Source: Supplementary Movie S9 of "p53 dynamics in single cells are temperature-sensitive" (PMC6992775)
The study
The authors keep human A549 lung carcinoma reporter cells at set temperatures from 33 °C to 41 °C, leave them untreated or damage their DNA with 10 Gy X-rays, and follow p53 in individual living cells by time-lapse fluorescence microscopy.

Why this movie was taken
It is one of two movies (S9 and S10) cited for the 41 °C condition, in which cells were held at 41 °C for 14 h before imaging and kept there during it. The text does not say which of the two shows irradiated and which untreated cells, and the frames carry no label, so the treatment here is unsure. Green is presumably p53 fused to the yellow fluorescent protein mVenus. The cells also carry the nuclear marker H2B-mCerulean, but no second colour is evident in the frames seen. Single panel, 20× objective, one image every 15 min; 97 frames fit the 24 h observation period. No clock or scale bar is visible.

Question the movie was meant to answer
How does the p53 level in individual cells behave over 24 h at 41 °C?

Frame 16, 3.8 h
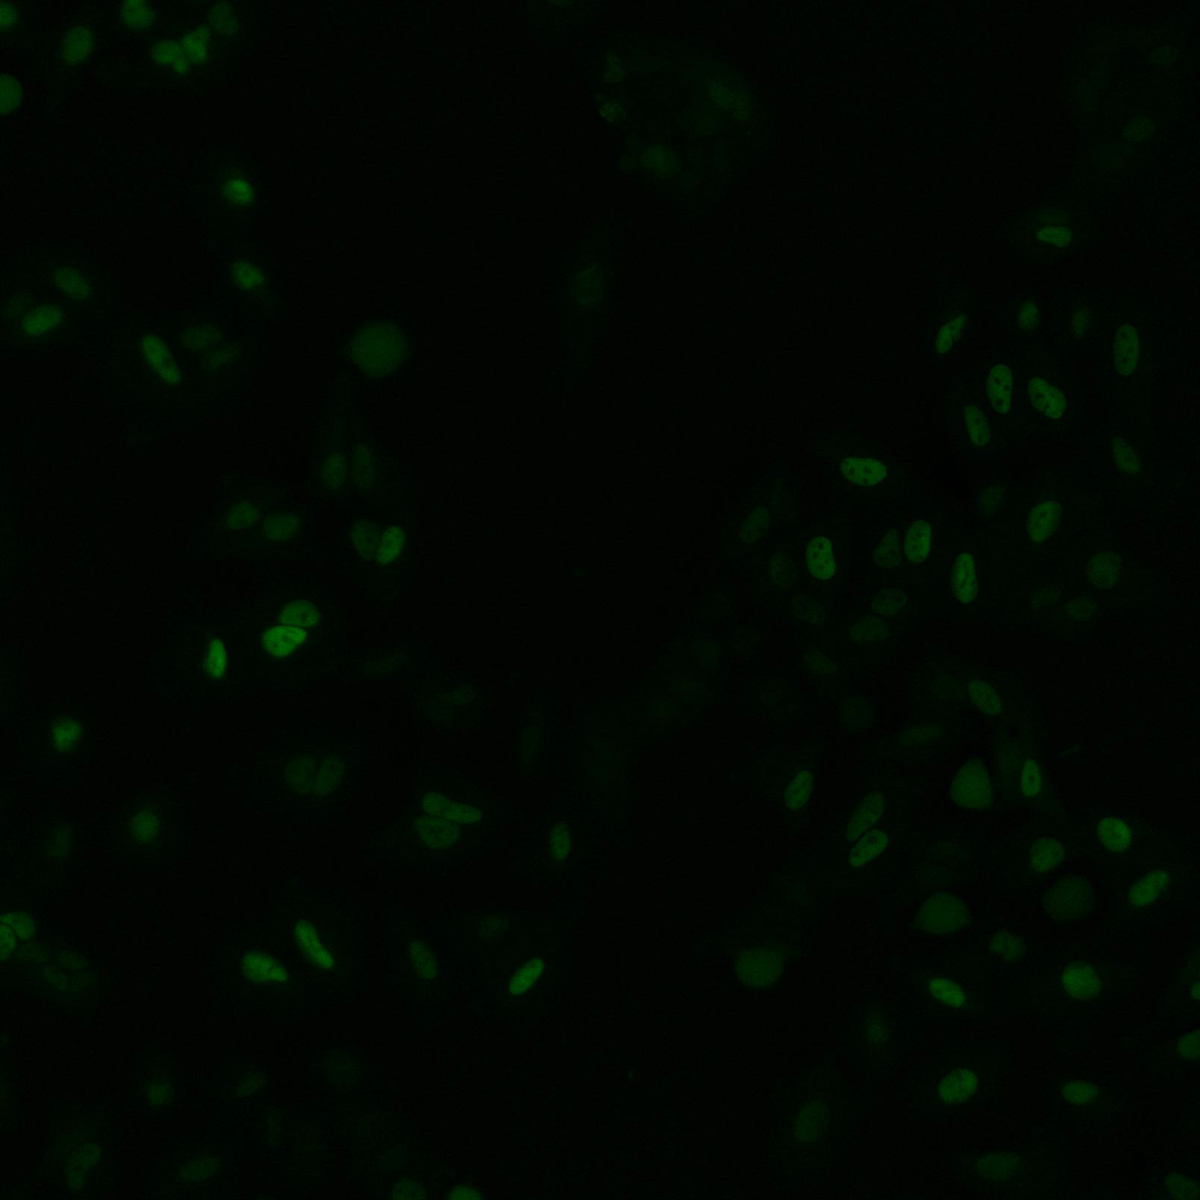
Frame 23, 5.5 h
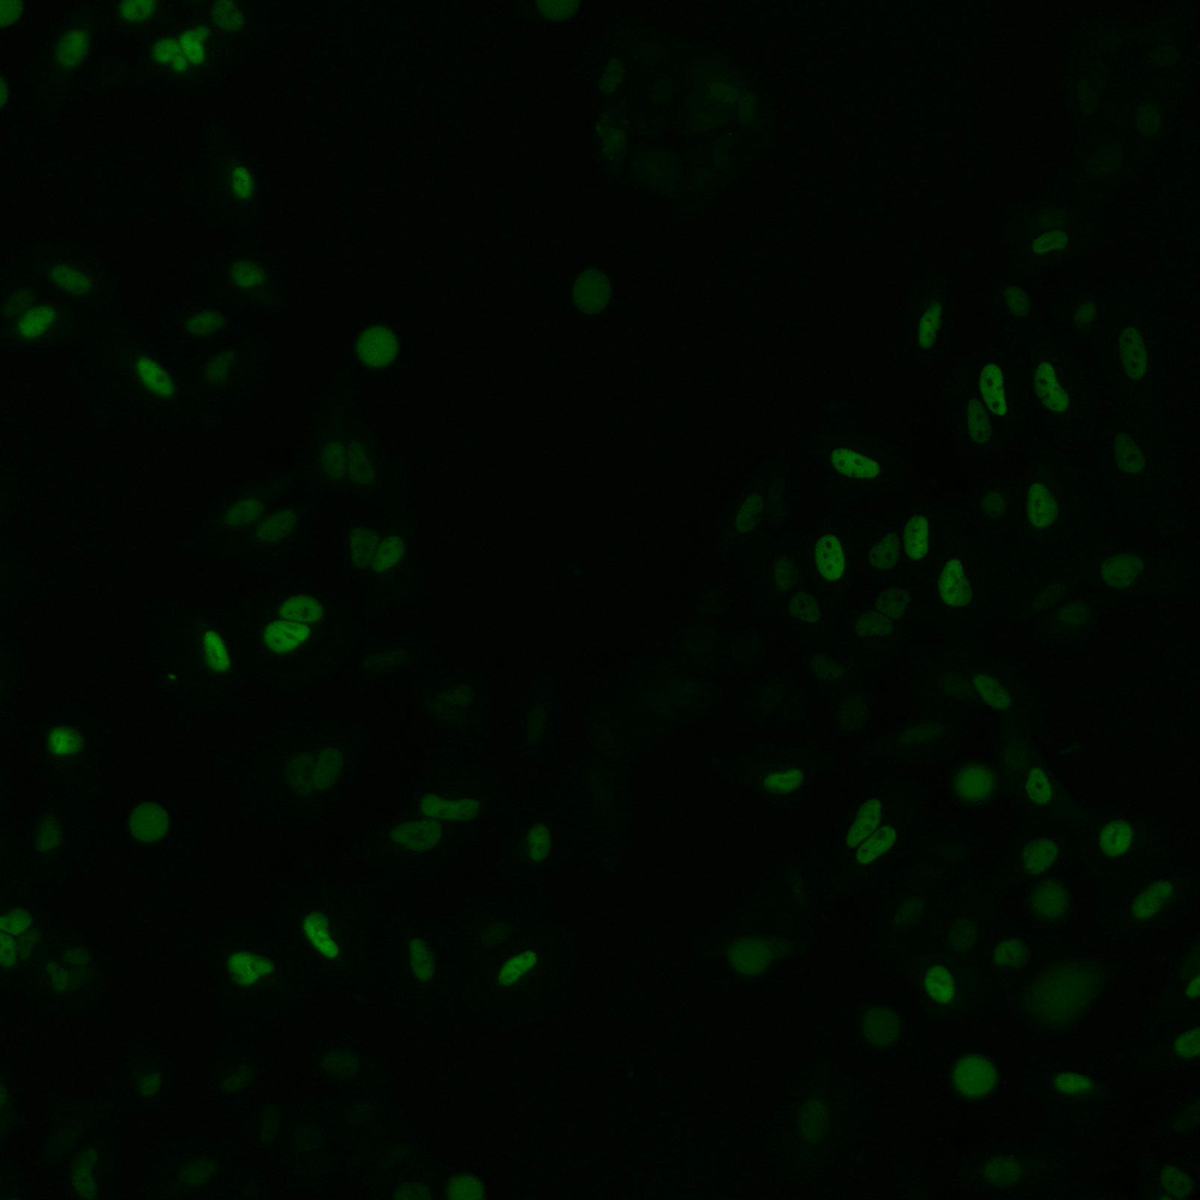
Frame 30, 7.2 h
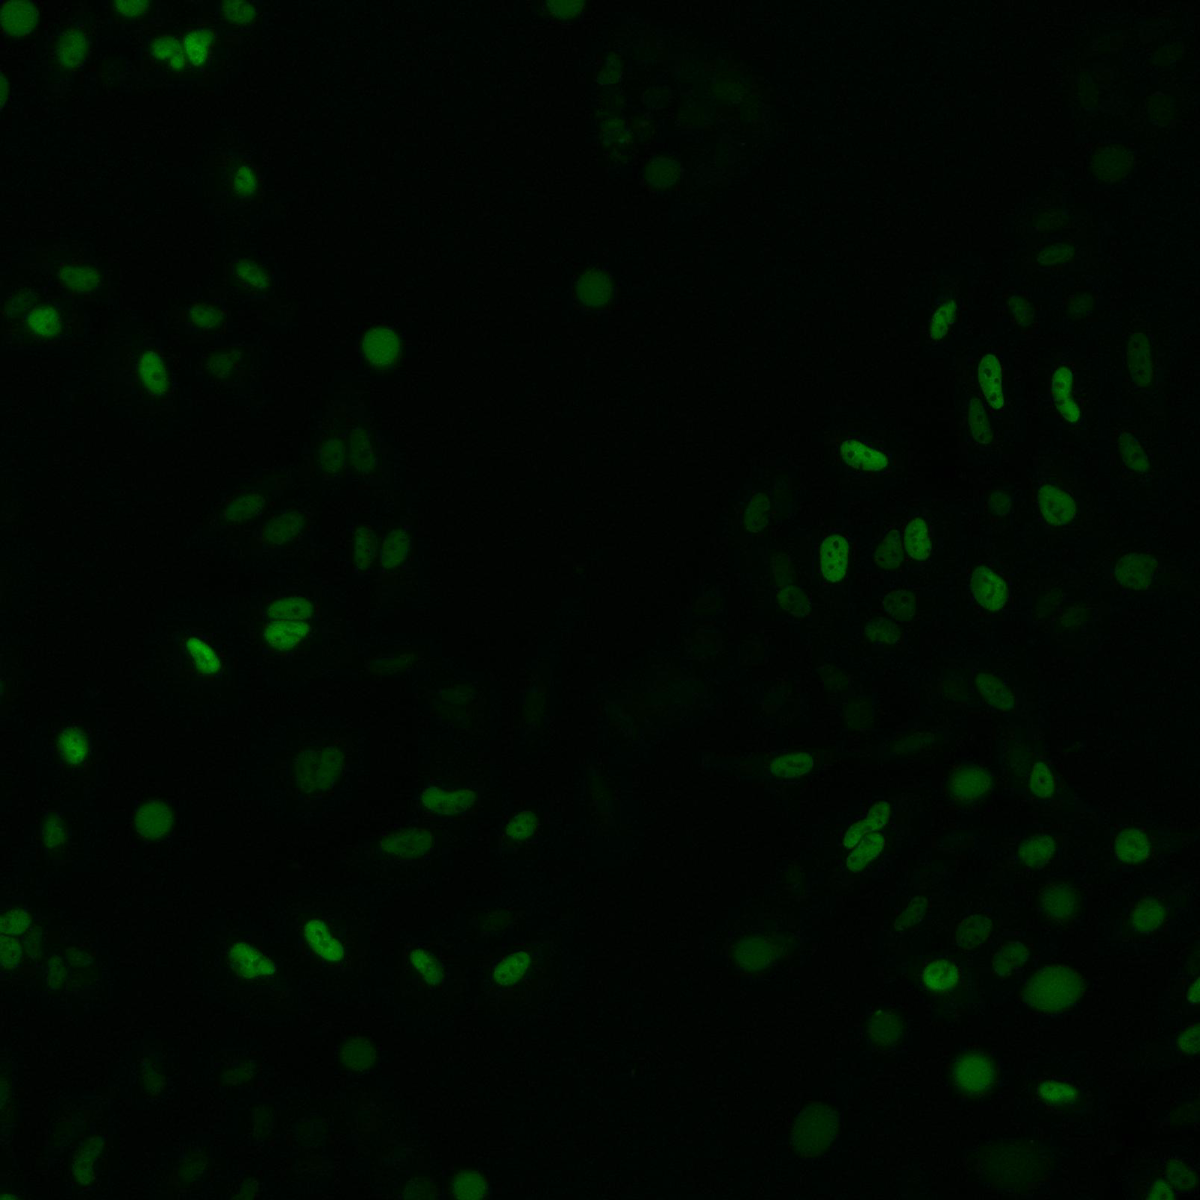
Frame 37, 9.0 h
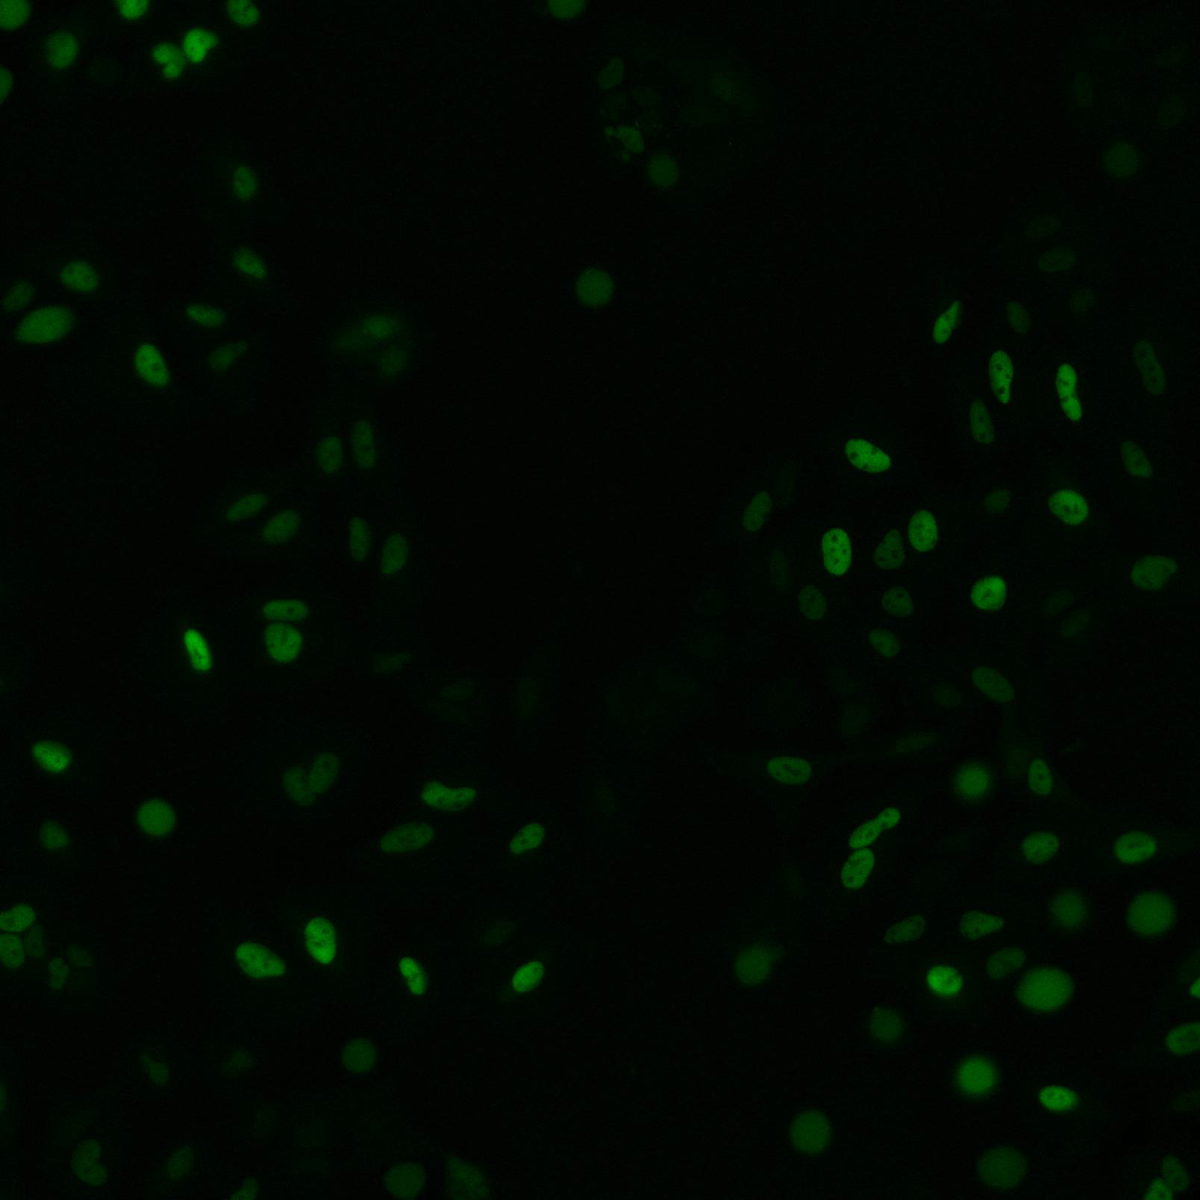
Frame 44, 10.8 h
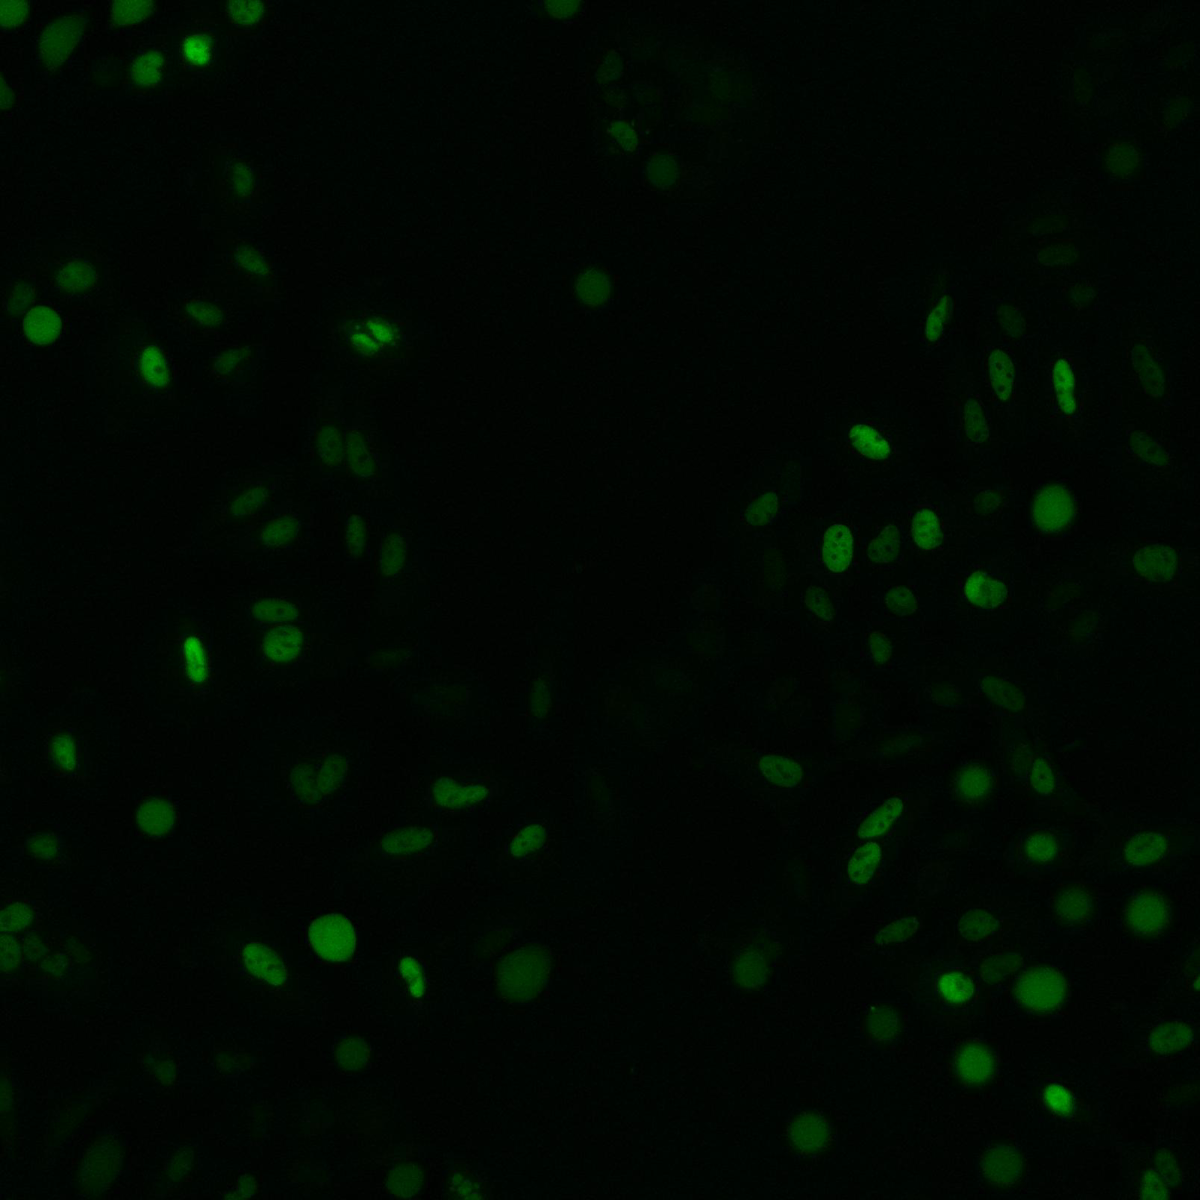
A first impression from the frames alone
At 41 °C cells enter mitosis freely but rarely divide, and leave by blebbing, re-spreading and forming many p53-positive grains. Seen: p53 floods a cell, the cell becomes a smooth sphere for many hours, then bursts or flattens without two clear daughters, and grains appear within about 1-2 h. My notes count only two probable divisions against more than thirty rounded cells lasting at least 4 h. Established: failed spindle assembly sustains the checkpoint, and slippage from it gives multi-micronucleated cells. Inference: a mild, sustained fever-range temperature disables the spindle or centrosomes while G2 progression and checkpoint signalling still work. The background is about p53 levels and predicts none of this, and it would distort any p53 trace that is not split by cell-cycle state.

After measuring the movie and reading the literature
At 41 °C cells enter division, then stick
In one film of lung cancer cells kept at 41 °C, 40 of 44 cells scored as starting to divide stayed round for four hours or more (or were still round after at least that long) and only two of the 44 may have divided, the rest dying, ending with a nucleus in many pieces, or not resolving, whereas at what is probably 37 °C such cells split within about 45 minutes.

What cannot be tested comes first. The movie carries no chromosome or spindle signal, so mitosis is read from p53 filling the cell and from rounding, and the cause stays open.

In S9 (41 °C), cells with ordinary nucleolated nuclei suddenly fill with p53-mVenus, pull in and become smooth spheres. The same flooding in S5 (inferred 37 °C, untreated) ends in two daughters within about 45 min in some 14 of 14 clear cases, so it is a usable sign of mitotic entry. In S9, 40 of 44 hand-scored cells stayed round at least 4 h, with a Kaplan-Meier median of 7.75 h. Twelve of 44 re-spread with many p53-filled bodies, 5 shrank as if dead, 2 may have divided, and 25 remain unresolved or were still round. Because these cells were found mainly through long tracks, I searched the brief tracks too: no later division appeared, but the search was incomplete. The 3-4 possible divisions in the film are all over by 7.5 h.

The second 41 °C movie, S10, repeats it in about 10 cells with no clear division. S7 (inferred 39 °C) is intermediate: about 13 prompt splits and 3 late cells delayed by up to 3.25 h.

The observation is confirmed. A block inside mitosis is well supported; slippage is shown for 12 of 44 cells; spindle or centrosome failure is inference. Radiation is unlikely to be the cause, as S9's slow p53 rise matches the untreated curve and S10's early peak the irradiated one, although S9's late fall fits less well. A hotter stage, or light added to heat, may contribute, because the few divisions come early despite 14 h of prior heating.

The paper plots the missing divisions (Figs 2F, 5A) and writes that most cells stopped dividing. It suggests p53 may keep cells from entering mitosis at such temperatures. In S9 at least 40 cells enter anyway. Their p53 before entry was above, not below, that of similar-sized nuclei (median rank 0.71, n = 29, p = 0.009), though 8 of 29 were below the median and cell-cycle phase may explain it. Arrest in the cells that never entered is not excluded.

Slippage and multinucleation after heat are known. The nearest paper opened, PMC6721694, used 48 °C for 10 min and saw slippage in cells heated while in mitosis. What remains is a new setting: entry during sustained mild heat, followed by an eight-hour hold. It is mainly a correction to how 'stopped dividing' is read.

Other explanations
1. Dying or detached interphase cells. For: 5 of 44 shrink and 12 bleb unresolved. Against: 12 re-spread and rebuild p53-filled bodies; the onset matches normal mitotic entry in S5. About 4% as main explanation.
2. Cytokinesis failure after a normal anaphase. For: one early cell (376,346) ends as two bodies. Against: hours-long rounding and many grains in 12 cells. Not excludable without H2B; about 5%.
3. Stage hotter than stated, or light plus heat. For: every possible division (3-4) is finished by frame 31 despite 14 h at 41 °C beforehand, and p53 rises anew from frame 1. Against light alone: S5 divides normally, though exposure per movie is unknown. About 20% as contributor, 5% as sole cause.
4. X-ray damage. If S9 were the irradiated movie this would compete; kinetics favour untreated and S10 has fewer long spheres. About 5%.
5. Tracking artefact or selection. Long spheres were hand-checked; the added search for short mitoses found none late, but was incomplete. Under 3% for the spheres, larger for the exact fraction.

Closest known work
PMC6721694 (opened by passages): MGC-803 and MCF-7, 48 °C for 10 min, then 37 °C, live imaging. Same: heat causes mitotic slippage, polyploidy and death (73.9% and 63.3% of cells heated in mitosis slip). Different: acute severe heat; cells heated in interphase rarely slip. What is left as new: cells entering mitosis during sustained 41 °C and holding a median 7.75 h before failing, in a p53 wild-type reporter line, with milder delay at 39 °C. That paper cites Vidair 1993 (CHO) and Nakahata 2002 (43 °C, 2 h) for heat-induced centrosome failure and mitotic catastrophe; I did not open these, and older work on sustained mild heat may exist outside the index. PMC4312095 (A549 at 40 °C, 3 days), PMC6511203 (HSP70 at mitotic centrosomes) and PMC7098889 (slippage mechanism): openings only, not opened. Source PMC6992775: passages and figures as listed.

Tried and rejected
Full-resolution segmentation was too slow and was replaced by half-size. Automatic track counts were not used as final numbers, because round interphase nuclei pass the filter. Shorter rounding in late entrants was not taken as a trend (censoring). A red or blue H2B signal was looked for and not found (99.9th percentile at most 9), so the test that would refute the reading, normal anaphases in H2B, cannot be run. Size bias as the explanation of high p53 before entry was tested and did not remove the effect. Hidden short mitoses were searched for and no late one found, incompletely. Literature searches found no live-cell report of sustained 41 °C mitotic block in A549; they cover titles and abstracts only.

